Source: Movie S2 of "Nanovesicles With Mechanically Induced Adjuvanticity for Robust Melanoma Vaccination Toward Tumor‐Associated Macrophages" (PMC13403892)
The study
The authors make nanovesicles of different stiffness for a melanoma vaccine, add them to cultured mouse macrophages, and test whether stiffness affects the cells, including through the mechanosensitive ion channel Piezo1.

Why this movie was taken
It is the PBS (no nanovesicle) control in a series that also tests vesicles of several stiffnesses and the Piezo1 agonist Yoda1. The cells are RAW264.7 macrophages made M2-like with IL-4 and loaded with Fluo-4 AM (green, brighter when intracellular calcium rises). Live confocal imaging at 37°C, one image every 15 s for 10 min, in calcium-containing medium. Left: PBS without GsMTx4. Right: PBS after 30 min pre-treatment with GsMTx4 (3 µM), an inhibitor used to block Piezo1. Above each cell is a plot of fluorescence change (F-F0) against time in seconds, fully drawn from the first frame. A green clock is printed below each cell. Scale bar 10 µm.

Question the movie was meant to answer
Does Fluo-4 calcium signal in macrophages given only PBS change over 10 min, and does it differ with GsMTx4?

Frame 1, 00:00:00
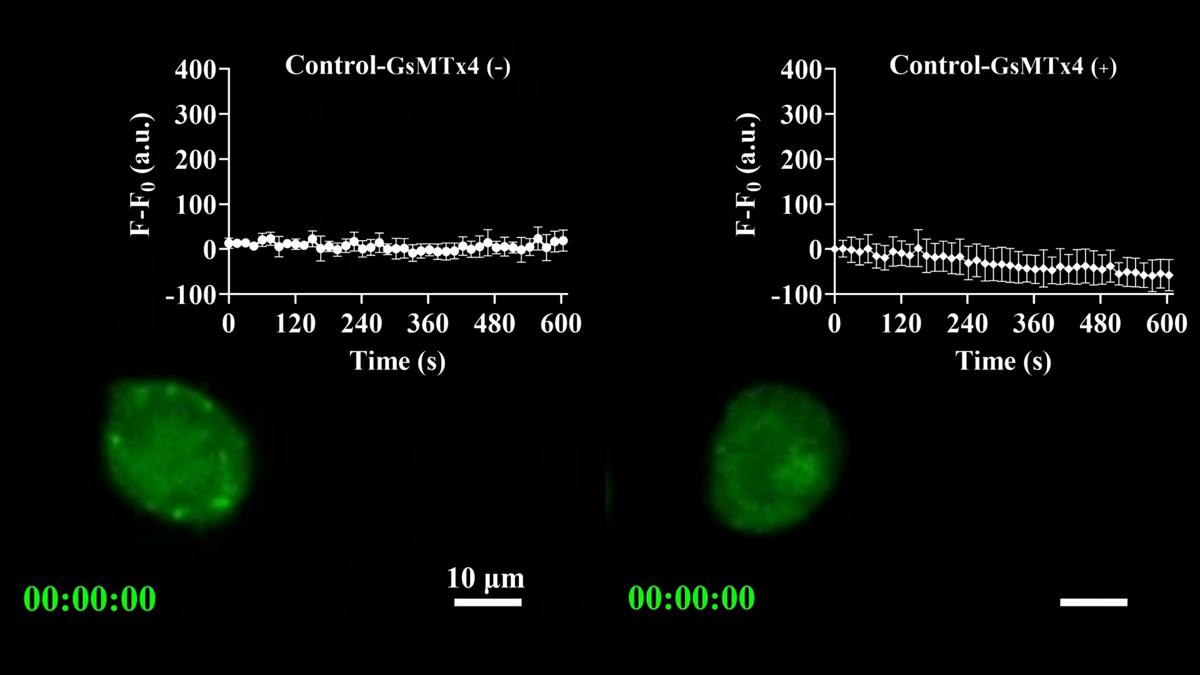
These two M2-like RAW264.7 macrophages are at rest, holding cytosolic calcium low against a steep inward gradient. In macrophages generally, free calcium sits near 100 nM against millimolar levels outside, kept there by plasma-membrane and ER pumps. Piezo1 is a cation channel that opens when membrane tension rises, letting calcium in, and ER release can amplify that entry. GsMTx4, a spider-venom peptide, partitions into the lipid bilayer and makes such channels harder to open; it also blocks other channels, including TRPC1 and TRPC6 (PMC9449670). With only PBS added, the pair tests whether handling or spontaneous channel activity moves calcium without a vesicle stimulus.

At time zero both cells are roughly 20 µm across and show dim Fluo-4 throughout, as expected of loaded, unstimulated cells. The GsMTx4 cell is rounded, while the untreated cell still pushes out one blunt corner, about 12.5 µm from its centre against 9 to 10 µm along its flatter sides. The untreated cell carries bright spots along its margin, and the GsMTx4 cell a brighter patch off-centre. These are probably dye trapped in vesicles or organelles, or thicker cytoplasm or membrane folds; one frame cannot establish local calcium signals. Fluo-4 is not ratiometric, so brightness differences between the cells may reflect loading rather than calcium. The pre-drawn traces already predict no large rise: close to zero without GsMTx4, and drifting to roughly −60 with it, which could be bleaching, dye leakage or reduced resting entry.

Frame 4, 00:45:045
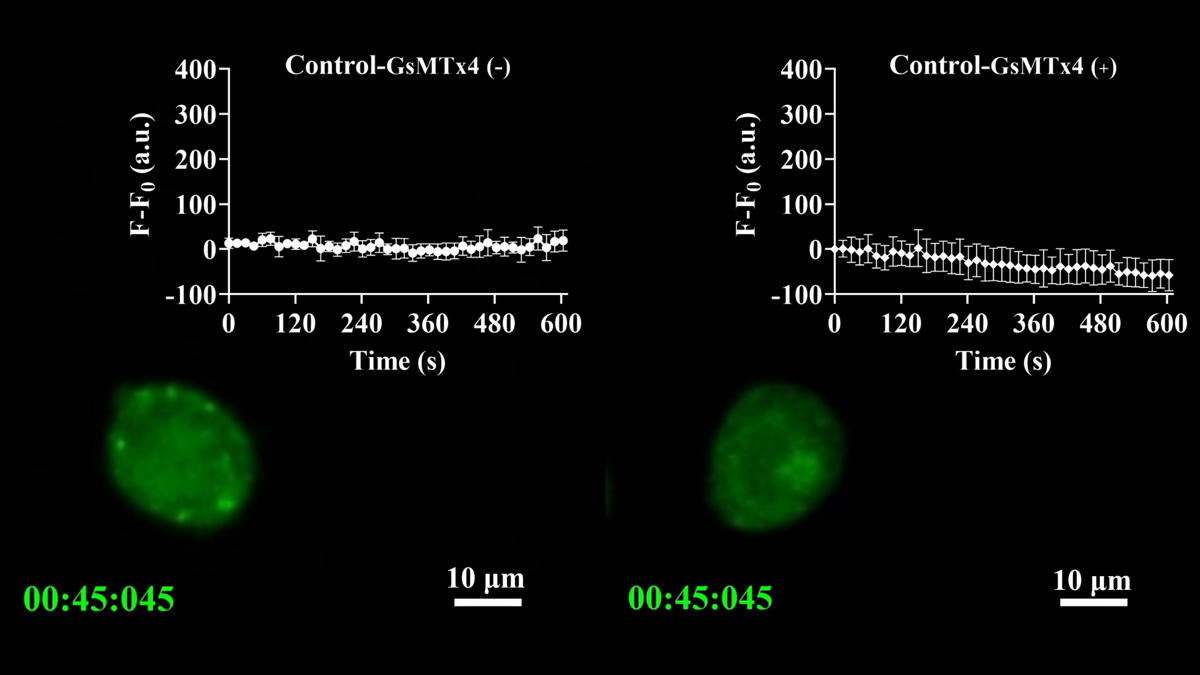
Both macrophages hold their resting calcium balance through the first 45 s: neither Fluo-4 signal rises across the cytoplasm, and no wave crosses either cell. Entry and leak are therefore probably still matched by the pumps, and handling and PBS have set off no sustained influx in the untreated cell. That leaves little for GsMTx4 to block so far. The treated cell has dimmed by roughly 4%, about the size of its frame-to-frame scatter, so this says nothing yet about Piezo1. At one image per 15 s, a calcium spike lasting only a few seconds could be missed.

The marginal spots in the untreated cell and the off-centre patch in the GsMTx4 cell stay in essentially the same places. In other cells, local calcium puffs last only about 25 to 30 ms at half-maximum (PMC9996433), so this persistence favours dye held in compartments or thicker, folded regions over repeated channel openings, though it does not identify the structures. The untreated cell's blunt corner begins to draw in, by about 0.4 µm; this is probably a small protrusion retracting, though a slight focus change could contribute. The GsMTx4 cell's outline is steady.

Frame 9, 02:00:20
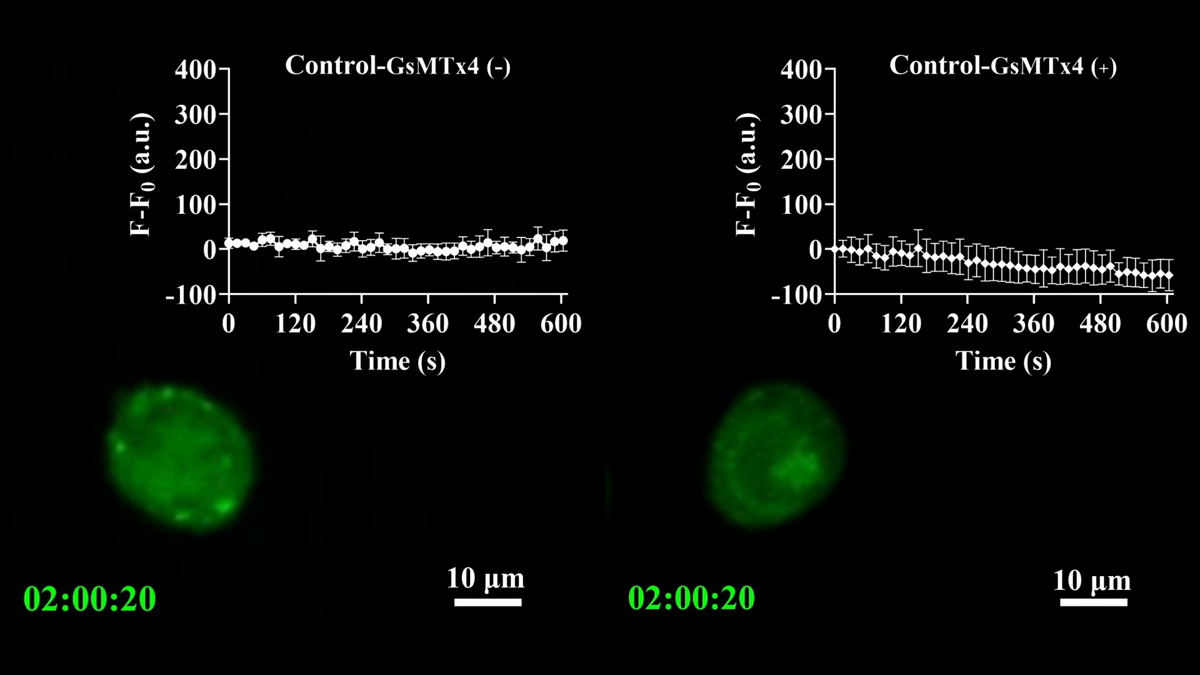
The untreated macrophage is pulling in its blunt corner while holding resting calcium. By 2 min the corner has retreated about 0.9 µm further toward the cell centre, probably as a small protrusion retracts, and neither Fluo-4 signal shows a cell-wide rise or travelling wave. PBS has therefore not set off sustained entry, through Piezo1 or any other route. The trace's small bump near 60-75 s, about 20 units, does have a counterpart in this cell, which brightens by 3 to 5% and falls back by 90 s; that is within its usual sample-to-sample scatter, so it is as likely noise as a brief calcium change.

The GsMTx4 cell is now about 8% dimmer than at the start, in line with a trace about 10 units below zero whose error bars still reach zero. Less resting entry could do this, but so could bleaching or dye loss, and a drop this small cannot separate them.

Most of the untreated cell's marginal spots keep their places and contrast for another 75 s, further favouring dye-holding compartments or membrane folds over channel openings, but one starts to fade. The GsMTx4 cell's bright patch persists beside a dimmer rounded area, possibly the nucleus, though no nuclear marker confirms it.

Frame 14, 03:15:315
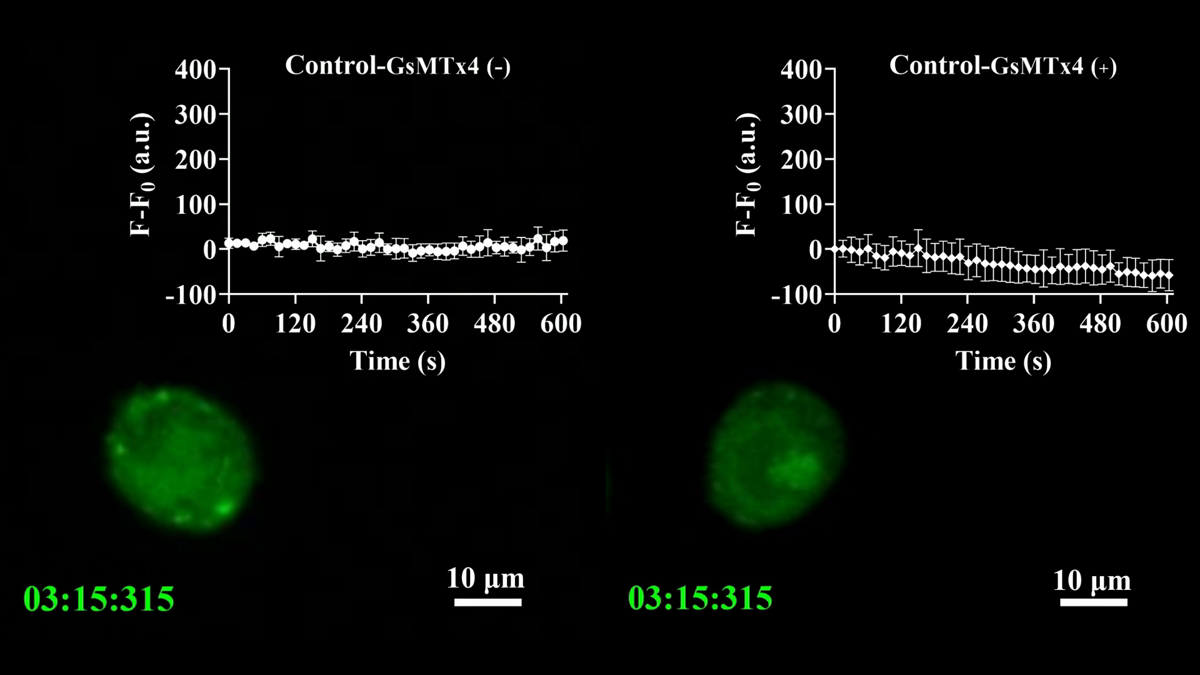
Both macrophages keep their calcium near rest from 2 min to 3 min 15 s: neither Fluo-4 signal rises lastingly across the cytoplasm. Calcium entry and removal therefore probably remain close to balance, with no sign that PBS has opened Piezo1 or started sustained store release. The untreated cell's corner has nearly finished drawing in, losing only about 0.2 µm more.

Both traces tick up near 150 s, to about 20 units without GsMTx4 and back to roughly zero with it. Each cell brightens by only 2 to 4% in that sample and loses it in the next. A blip this small and brief, present despite the inhibitor, is more likely noise than Piezo1 opening. Across this interval each trace slips by only about 10 units, so the fall is not yet distinctive to GsMTx4, and bleaching or dye loss could contribute to both, although the treated cell is now about 12% below its start and the untreated one about 2%.

Three of the untreated cell's marginal spots persist with only slight flicker, as does the treated cell's off-centre patch, adding to the case for stable dye-rich structures rather than calcium puffs. Two other marginal spots lose contrast lastingly, so some of these structures are probably moving out of the focal plane, flattening or losing dye.

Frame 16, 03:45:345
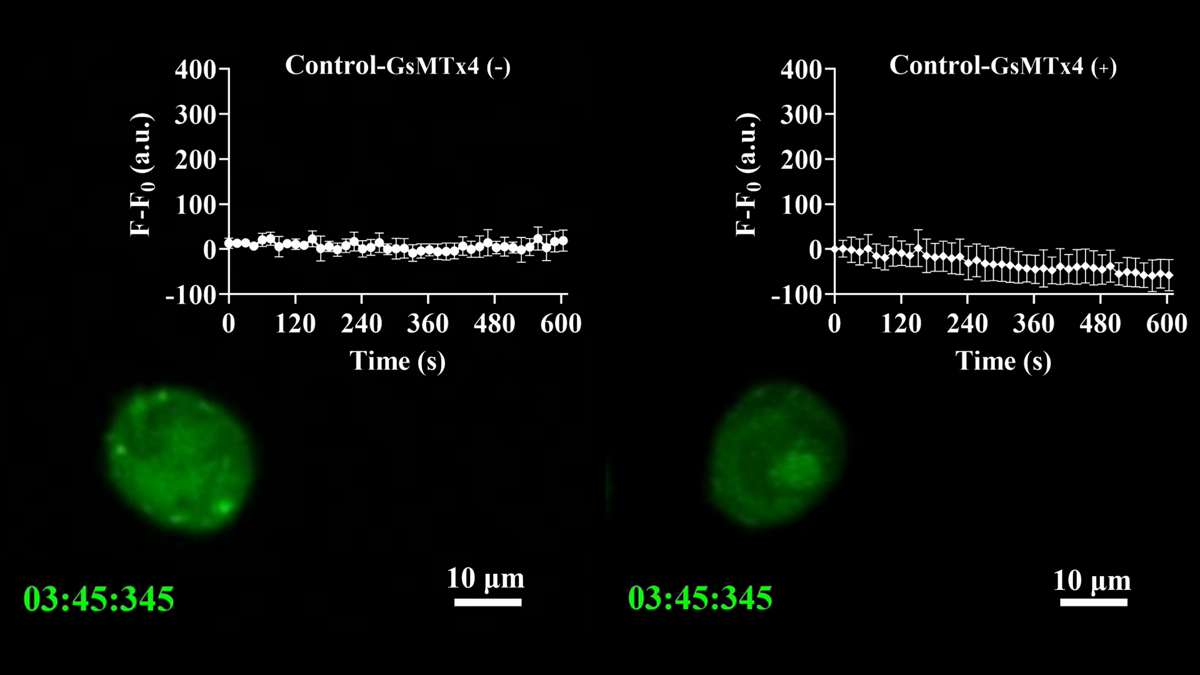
Neither macrophage shows a lasting departure from resting calcium between 3 min 15 s and 3 min 45 s: no Fluo-4 wave spreads through the cytoplasm, and outlines barely change. The untreated trace climbs by up to about 20 units to a peak near 225 s, and this cell brightens with it, by roughly 9% over these 30 s. The whole cytoplasm takes part, so a small cell-wide calcium rise is possible, but the change is close in size to the earlier blips and a focus or illumination shift could do the same. PBS therefore still shows no sign of triggering large or sustained entry through Piezo1 or another route.

The GsMTx4 cell is at most slightly dimmer, and its trace stays near −20, so any loss of signal is slow. Its off-centre patch keeps its size, shape and brightness, which gives no sign of local calcium release. The untreated cell's marginal spots also keep their places, beside a dimmer rounded region that could be its nucleus or a vacuole, though no marker distinguishes them.

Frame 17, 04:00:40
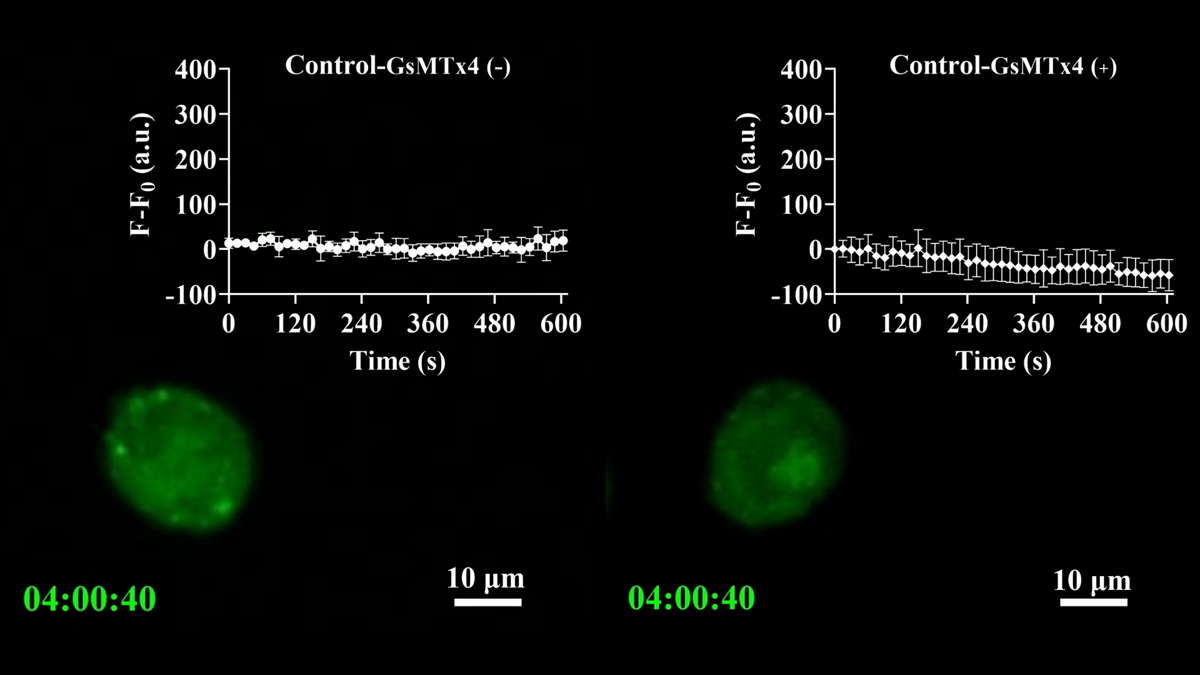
The untreated macrophage loses the small brightening of 15 s ago and returns to resting level, with no Fluo-4 wave in either cell at 4 min. The cell dims by about 10% in one sample as its trace falls from near 20 units to about zero. Pumps could clear a very small calcium excess that fast, and the dip is uneven in a way that a uniform loss of illumination would not give: cytoplasm and two marginal spots fade, while two other spots stay as bright. A slight focus or tilt change could also do this. Either way, the swing lasts a single sample and gives no sign of sustained Piezo1 opening.

The GsMTx4 trace also steps down by about 10 units, to near −30, so this small drop is not specific to the inhibitor, although the treated cell's baseline is now lower. The treated cell dims by about 3%, and its off-centre patch also looks slightly fainter but stays in place.

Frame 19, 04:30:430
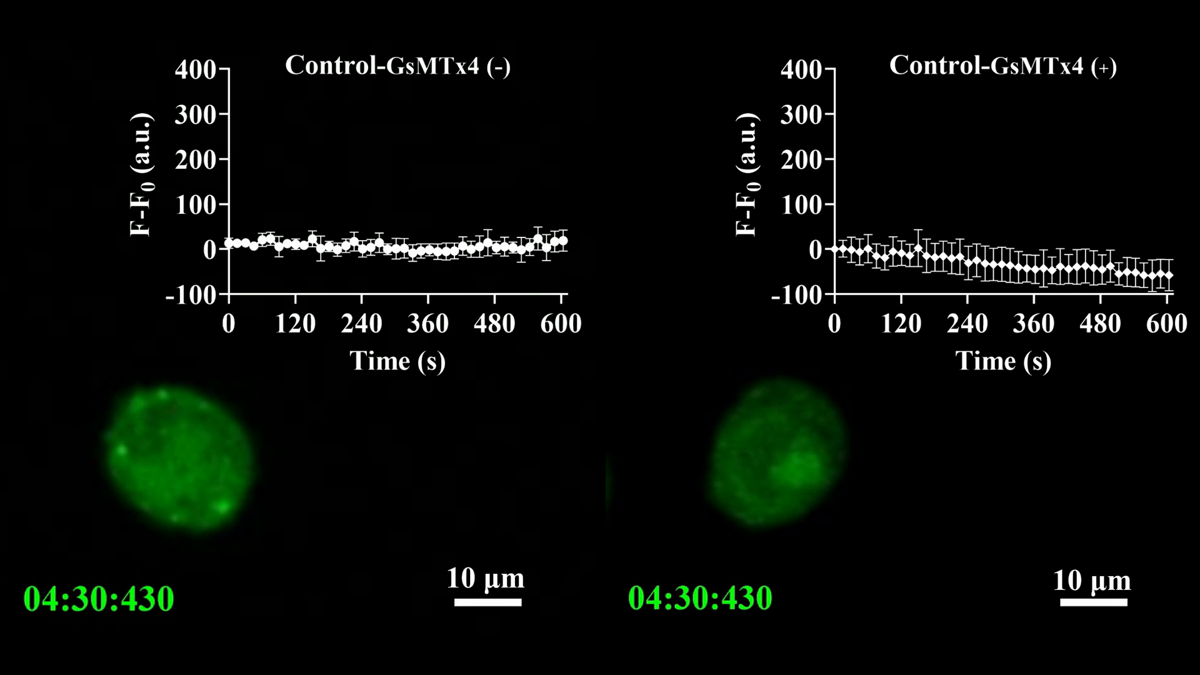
Both macrophages keep calcium entry and removal in apparent balance to 4 min 30 s, with no Fluo-4 wave or large rise in either. The untreated trace recovers to about 12 units near 270 s and this cell brightens by about 7% with it, so the preceding dip was not the start of a lasting decline. Its remaining marginal spots hold their places, as does the GsMTx4 cell's off-centre patch, fitting stable dye-rich structures.

The GsMTx4 trace stays near −30, so its downward drift pauses here, and the treated cell recovers by a few percent. The untreated trace starts near +12 rather than zero, so its gap from the treated trace overstates how differently the two conditions have changed; slow bleaching or dye loss may contribute to both, and reduced resting entry under GsMTx4 remains only a possibility.

The untreated trace has risen and fallen sample by sample with this very cell, so it probably comes from this cell or this field, with error bars that may describe several regions or cells. Because the swings reverse from one sample to the next, they look more like measurement scatter than a calcium rhythm.

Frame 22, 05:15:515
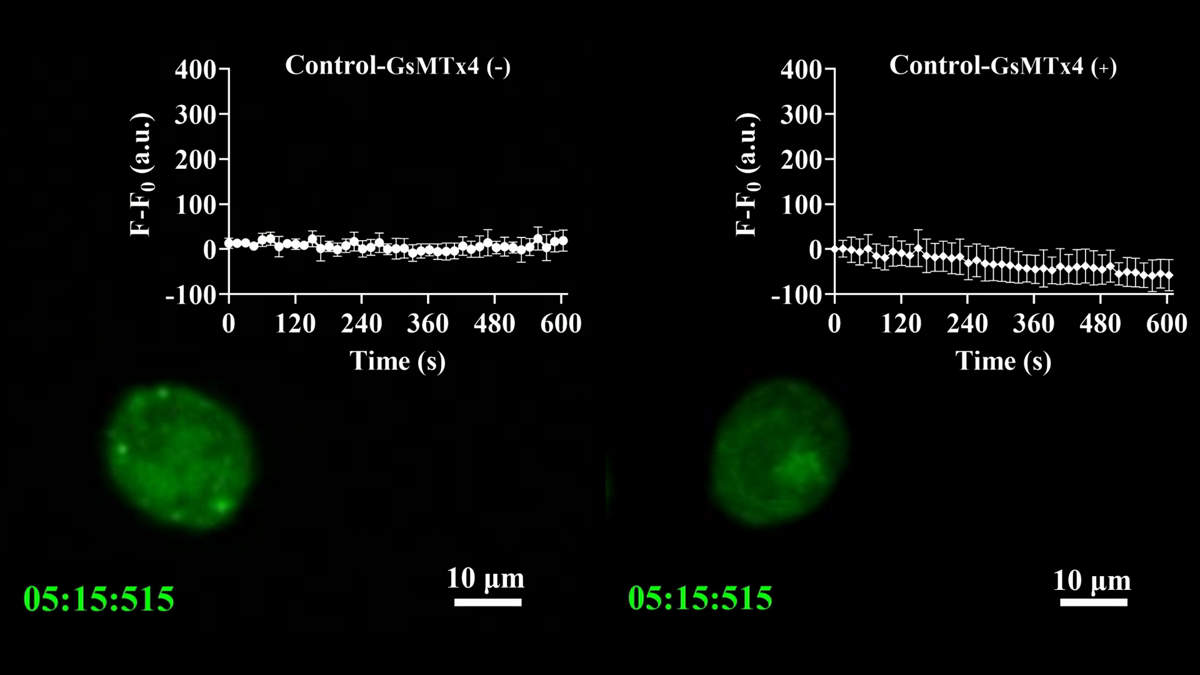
Both macrophages stay near resting calcium past the halfway point, with no Fluo-4 rise or wave in either between 4 min 30 s and 5 min 15 s. The untreated trace falls from about 12 units to near zero and stays there, and this cell's cytoplasm dims by about 5% with it. The small lift at 270 s therefore did not grow into sustained entry.

The GsMTx4 trace slips only about 5 units, to near −37, less than the untreated trace falls over the same 45 s, and the treated cell dims by about 6%, so this interval adds no evidence for an inhibitor-specific loss of calcium. The treated cell's off-centre patch stays in place, as do the untreated cell's remaining marginal spots.

Overexpressed Piezo1 inactivates rapidly, but native Piezo1 currents in many cells inactivate much more slowly or hardly at all (PMC11474052); which applies in these macrophages is not shown here. Brief, isolated openings could still pass unseen at this frame rate. The quiet signal argues against sustained or amplified entry, not against every channel opening.

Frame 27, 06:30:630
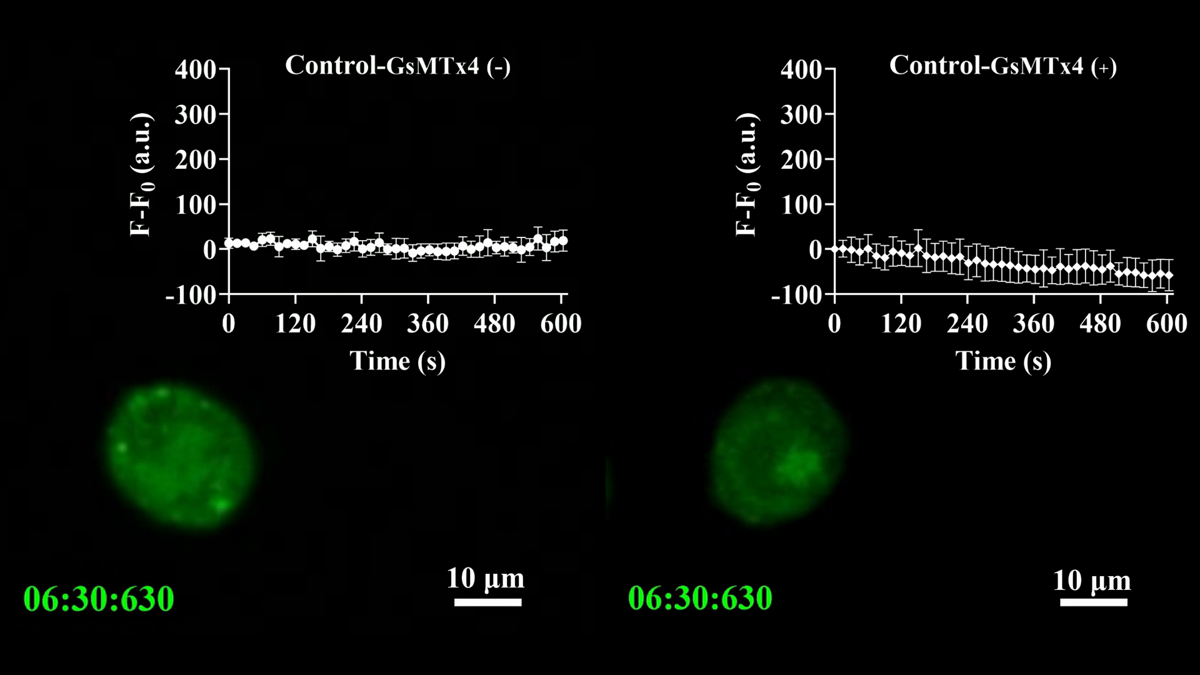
Both macrophages keep cytosolic calcium at or slightly below its starting level through 6 min 30 s, with no Fluo-4 rise or wave in either cell, so PBS still shows no sign of opening Piezo1 enough to cause sustained entry. One of the untreated cell's marginal spots loses about half its remaining contrast around 5 min 45 s and does not recover, while three others and the GsMTx4 cell's off-centre patch stay clear. A single dye-rich structure leaving the focal plane, or a fold flattening, would probably explain that better than a fall in calcium, since the surrounding cytoplasm hardly changes.

The untreated trace settles to its lowest level, about 5 to 8 units below zero and some 20 below its start; this cell is about 6% below its own start. The GsMTx4 trace slips by about 10 units, to between −45 and −50, and most of its error bars since 5 min 30 s no longer reach zero. The treated cell is now about 17% dimmer than at time zero. Within this interval the two conditions fall by similar small amounts, which does not single out an inhibitor effect, but the total loss is clearly larger with GsMTx4. Bleaching, dye loss, focus drift and reduced resting entry all remain possible.

